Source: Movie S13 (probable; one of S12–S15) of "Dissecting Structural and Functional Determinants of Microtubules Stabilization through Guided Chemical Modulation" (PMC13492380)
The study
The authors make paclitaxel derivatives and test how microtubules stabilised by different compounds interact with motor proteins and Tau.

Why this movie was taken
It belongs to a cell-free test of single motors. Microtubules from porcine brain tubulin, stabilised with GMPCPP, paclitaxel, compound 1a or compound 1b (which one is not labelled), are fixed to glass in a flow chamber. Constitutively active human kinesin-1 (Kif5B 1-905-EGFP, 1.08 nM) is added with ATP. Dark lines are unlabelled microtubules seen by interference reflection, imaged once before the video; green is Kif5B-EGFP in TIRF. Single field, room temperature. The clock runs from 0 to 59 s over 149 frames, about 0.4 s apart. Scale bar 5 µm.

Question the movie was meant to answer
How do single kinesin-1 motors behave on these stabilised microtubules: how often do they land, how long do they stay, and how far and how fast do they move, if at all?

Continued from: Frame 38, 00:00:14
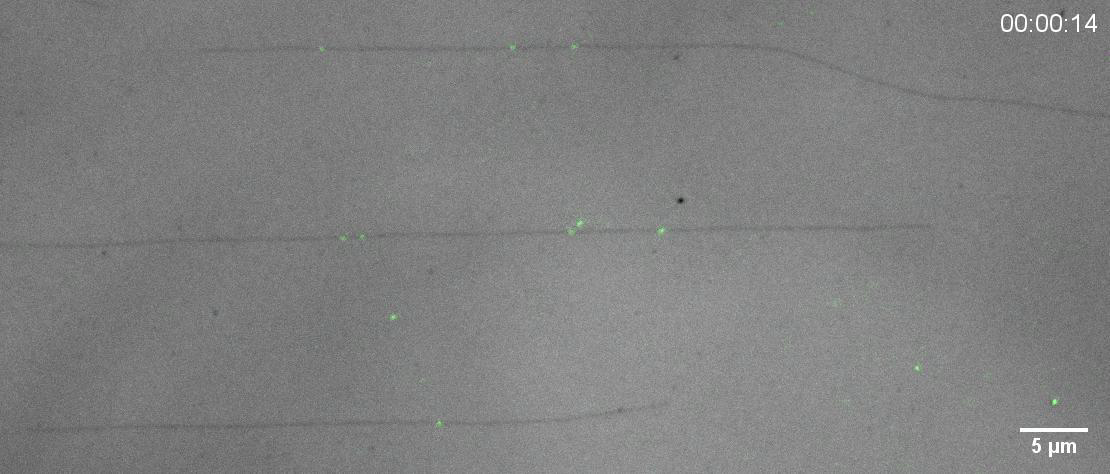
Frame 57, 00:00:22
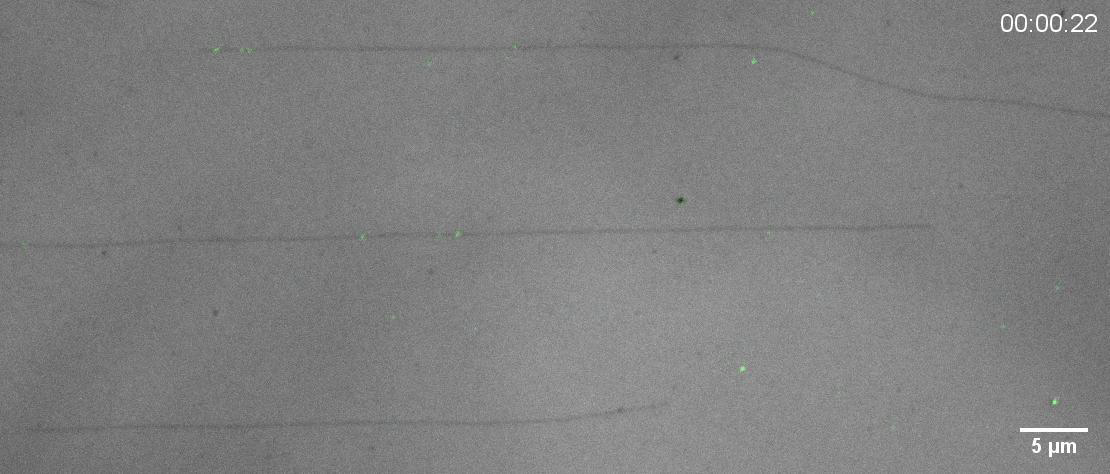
Kif5B shows its longest run so far on the lower microtubule: the motor that had just begun stepping advances steadily toward the bent end, adding about 2.8 µm in 4 s for about 3.5 µm in all, then loses its signal many micrometres before the end. That is over 400 probable 8 nm steps at about 0.7 µm/s, so this lattice can support well over a micrometre of travel. Release is likely, though bleaching would look the same. A second motor far behind it moves about 1.2 µm the same way, then is also lost.

On the central microtubule the walker closing on the stationary motor probably meets it. The two signals come within about 0.6 µm and nearly merge at 15–16 s, then only the stationary one remains. In the next frames it dims and sits about 0.2 µm farther along, then returns to its old place. The walker therefore probably let go at or near the obstacle rather than pushing past, though bleaching there is possible. The stationary motor has held this site since the movie began, with fluctuating brightness. Farther along, the leading walker gains about 1.3 µm before vanishing. A newer arrival about 7 µm beyond the stationary motor has not moved.

Three signals newly appear near the upper microtubule's putative plus end, probably fresh landings. The long-lived off-lattice spot beside the central microtubule disappears by 17 s, removing one drift reference.

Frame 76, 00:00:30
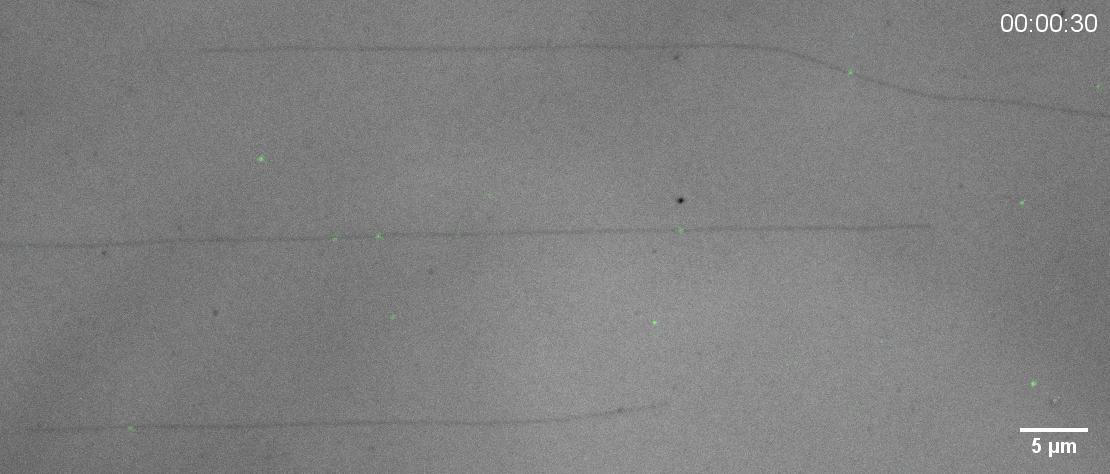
One Kif5B motor on the central microtubule makes the clearest run of this interval. It is first seen at 26 s, hesitates for about 0.8 s after its first 0.6 µm, then walks steadily toward the putative plus end at about 0.65 µm/s. It is about 2.2 µm along by 30 s, while a faint spot on nearby glass holds its place. The lower overall average thus comes from the brief hold and not from slow stepping. A second Kif5B about 1.4 µm ahead moves a little the same way and is lost before the walker reaches it, so no collision occurs.

The two static motors farther back on this lattice never step before losing signal, the newer by 24 s and the other by 26 s, after some 26 s at one site. Two fresh signals then flank the latter's site, 1–2 µm from it, so they are probably new landings.

Short runs continue on both other microtubules in their established directions. On the upper one, a bright motor beyond the slope covers about 1.3 µm in 1.6 s, and another on the straight part about 1.1 µm in 1.2 s. On the lower one, two motors gain about 0.9 and 1.7 µm toward the bent end, each at 0.7–0.8 µm/s. A Kif5B landing 4 µm short of the central plus end vanishes within about 1 s, too soon to have walked off, so release and bleaching remain unresolved.

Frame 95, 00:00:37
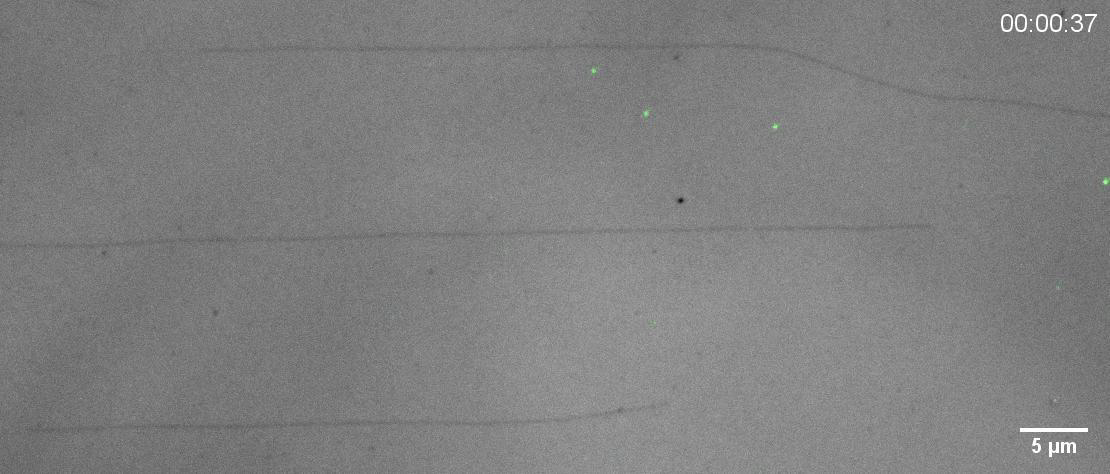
One Kif5B motor on the central microtubule probably makes by far the longest run yet. The walker from the last interval keeps advancing toward the putative plus end, dims sharply for about 1.5 s near 33–34 s, then reappears as a fainter spot just where steady stepping would have carried it. By 37 s it has covered about 7.4 µm from its first sighting, at an even 0.65 µm/s. The lasting drop in brightness would fit bleaching of one of the dimer's two EGFPs; a replacement motor landing exactly on the same path is less likely but not excluded. It is missing again in the last frame.

Farther back, one motor advances more than 2 µm and passes the site that the stationary motor had occupied until 26 s, so no permanent block lies there. It is lost about 1.7 µm short of another motor that walked about 0.8 µm and then stalled.

At 32 s a bright Kif5B appears 1.3 µm short of the central microtubule's end and walks to the tip in 1.6 s, still bright. It is gone in the next frame, so it probably ran out of track and let go. This supports that end as the plus end.

On the upper microtubule one motor stays put for about 2.4 s, while runs of 1–2 µm elsewhere keep each lattice's direction. No motor shows on any lattice in the last frame, though EGFP on glass stays bright.

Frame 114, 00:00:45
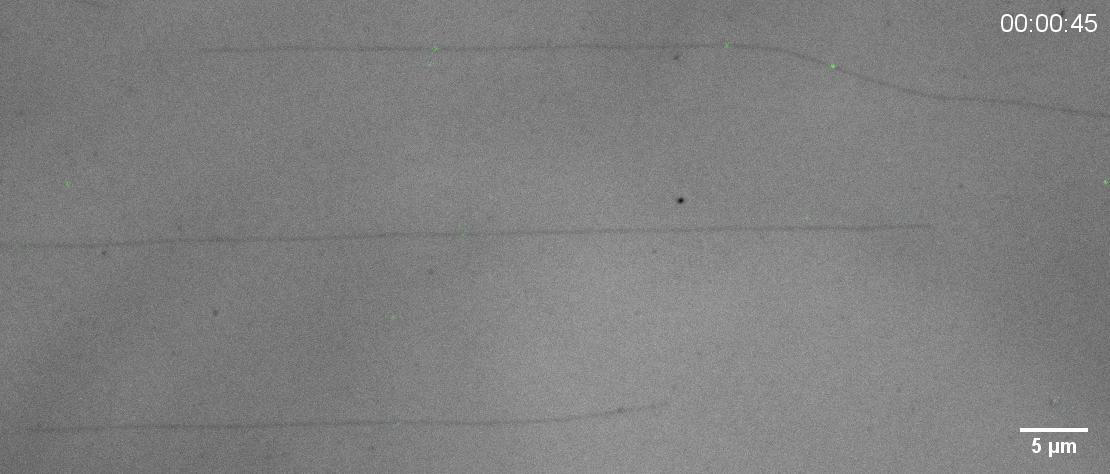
Kif5B motors are visible on the lattices again in the very next frames, so the blank at 37 s was a momentary coincidence of sparse, faint signals.

On the central microtubule, two motors over 9 µm apart advance toward the putative plus end together. The rear one is a new, bright arrival that covers about 2 µm in 3.6 s before fading. The faint front one is probably the long walker of the last interval, because it reappears on the same straight path at the same 0.65 µm/s. It adds 2.5 µm in 4 s before its signal is lost at about 43 s. If it is one motor, its run reached about 11 µm in 17 s, some 1,400 probable 8 nm steps. That is far beyond the usual micrometre, so a replacement during the dim gaps must stay open. A faint motor farther back stays put for about 5 s. The bright signals nearer the plus end at 41 and 44 s are probably separate landings.

On the upper microtubule, one motor near the bend creeps only about 0.4 µm in over 3 s, perhaps stalled, while another far ahead advances about 1.2 µm in 1.6 s in the usual direction. On the lower microtubule, a motor lands at 41 s and stays at one place for at least 3 s while dimming.

Meanwhile, three motors on glass disappear, two dimming first. That fits sequential bleaching of a dimer's EGFPs, so some apparent run endings could also be bleaching.

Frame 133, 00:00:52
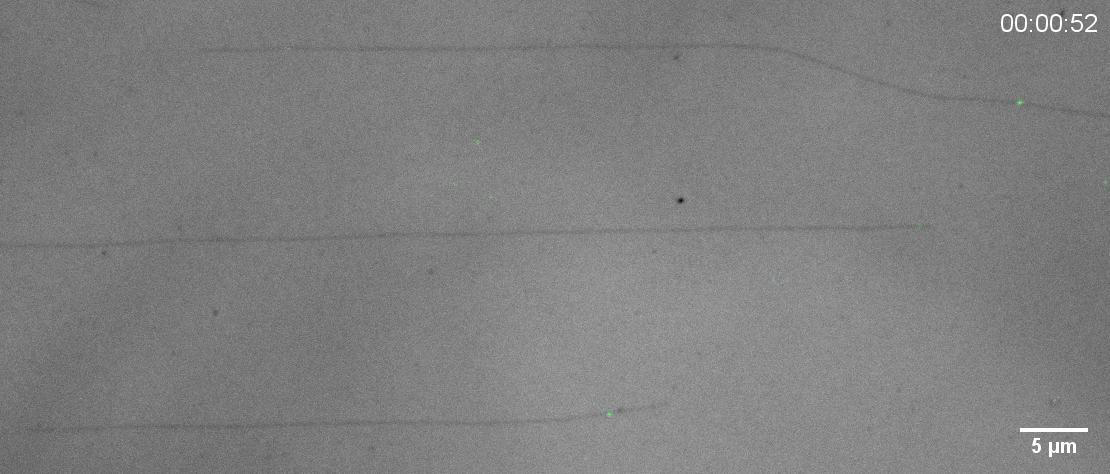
Kif5B walks on all three microtubules at the pace seen earlier, but one motor near the central plus end does not step. It sits about 1 µm short of that end from 48 to 52 s, while a motor farther back on the same lattice covers about 2.4 µm in 3.2 s, at 0.7 µm/s. A second Kif5B is seen briefly 1.2 µm behind it near 51 s, and by the end of the interval only a faint trace of the stalled one is left. A brighter motor walked through the same place to the tip at 32–33 s, so a lasting gap in the tubulin is unlikely; an inactive motor or a contact with the glass fits better.

On the upper slope, a motor probably travels about 3 µm between 48 and 52 s in the usual direction, at a steady 0.8 µm/s, and is still bound; two signals at its start make the first segment less certain. Another motor on the straight part runs about 1.5 µm in 2 s at 46–48 s.

On the lower microtubule, the motor that landed at 41 s flickers at its site until about 48 s without stepping. Two others walk toward the bent end: one covers about 1.8 µm in 2.4 s before it is lost, and one nearer the end gains about 1 µm in 1.2 s and is still bound.

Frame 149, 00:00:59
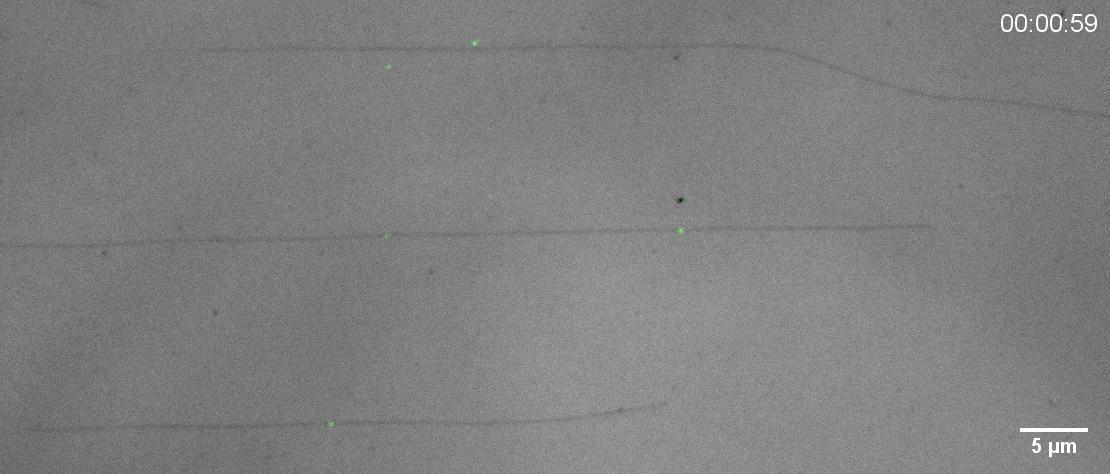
Kif5B motors are still walking normally as the movie ends. One on the central microtubule holds still for about 0.8 s near 54 s, creeps about 0.4 µm over the next 1.2 s, then walks 2.3 µm toward the putative plus end at 0.7–0.8 µm/s. The whole path is about 2.7 µm and the motor is still bound. A brief pause or an unnoticed replacement motor could explain the slow start.

On the upper slope, the motor followed since 48 s gains another 1.6 µm before its signal goes, making a probable run near 4.7 µm. Two more then walk about 6 µm apart, each gaining nearly 2 µm at 0.7–0.8 µm/s, while a spot on nearby glass stays fixed. The lower walker adds about 1.9 µm, for nearly 3 µm in all, and is lost more than 2 µm before the bent end. Another starts farther back and gains about 1 µm the same way by the last frame.

Overall, most linked motors run at 0.6–0.8 µm/s for one to several micrometres, and a minority stall. So this stabilised lattice supports processive stepping; judging the stabiliser's effect requires the other conditions.

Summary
Kif5B dimers land from solution on fixed, stabilised microtubules, and most that stay long enough move steadily one way, as expected from ATP-driven, hand-over-hand stepping. In the first 2 s, one motor moved along the central microtubule and another moved the opposite way on the upper one. Later runs kept each track's direction, so the upper microtubule probably has opposite polarity to the other two, whose plus ends lie at the right-hand end (central) and the bent end (lower). At 32–33 s a motor walked to the central tip and vanished there, which supports that reading.

Around 5–8 s, motors on the central and lower microtubules ran 1–2 µm. At 14–19 s, a lower-microtubule motor covered about 3.5 µm. From 26 to 43 s, a central motor probably travelled about 11 µm, dimming on the way, with short dropouts that leave replacement possible. Every lattice looked empty in just one frame at 37 s. Runs continued to 59 s, including a probable 4.7 µm on the upper slope. A minority of motors stayed put for seconds, one for about 26 s. Most runs ended in mid-lattice, through release or bleaching.

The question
This movie answers partly. Motors clearly move: about 50 trackable runs have a median speed near 0.7 µm/s (middle half 0.6–0.8) and a median observed length near 1.5 µm, while glass-bound spots stay fixed. Roughly 100 arrivals were seen for at least two frames on about 183 µm of track in 59 s, or some 0.009 per µm per second. This is a rough count, because faint motors drop out and brief binding is missed. Visible time on the lattice is typically 1–3 s. Spots on glass last about as long, so bleaching and detachment cannot be separated and true dwell times and run lengths are uncertain. The stabiliser is unlabelled and there is no comparison condition within the movie, so no effect of paclitaxel or its derivatives can be judged.

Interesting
1. One Kif5B signal holds a single site on the central microtubule almost without a break from 0 to 26 s. At 15–16 s a walker comes within about 0.6 µm of it and is lost, probably a meeting with an obstacle. After the stationary signal has gone, another motor walks through the same place at about 33 s. An inactive or glass-caught motor therefore fits better than a lasting lattice block. In other work, single kinesins left early at engineered lattice defects but did not pause there preferentially [PMC5347089]. The position and the later passage are fairly certain; the cause is not. Adding fresh motors after washing, and mapping stall sites, would test it.

2. The 11 µm path on the central microtubule far exceeds the usual kinesin-1 length of about a micrometre. Its position fits one straight line at 0.65 µm/s through the gaps, and its dimming would suit bleaching of one EGFP. Low-salt buffer, a small motor cluster or chance relinking could also explain it. Confidence that it is one motor is moderate. Photobleaching-step counts, salt titration and bleaching-corrected kymographs would test this.

3. About seven separate motors are first seen within some 1.3 µm of the central microtubule, 1–2 µm beyond the long-lived stationary site, between 11 s and the end. Random landing would rarely cluster this tightly. A locally altered or better exposed lattice could attract landings, but uneven detection along the track could contribute. Confidence is low to moderate. Longer recordings of the same microtubule, with landing maps, would settle it.

4. Some motors wait or creep before walking, as on the central microtubule around 6–8 s, 27 s and 54–56 s. Slow engagement or a temporary block could explain this. Confidence is moderate to low, because a replacement motor looks similar. Faster imaging with brighter dyes, at several ATP concentrations, would separate these.

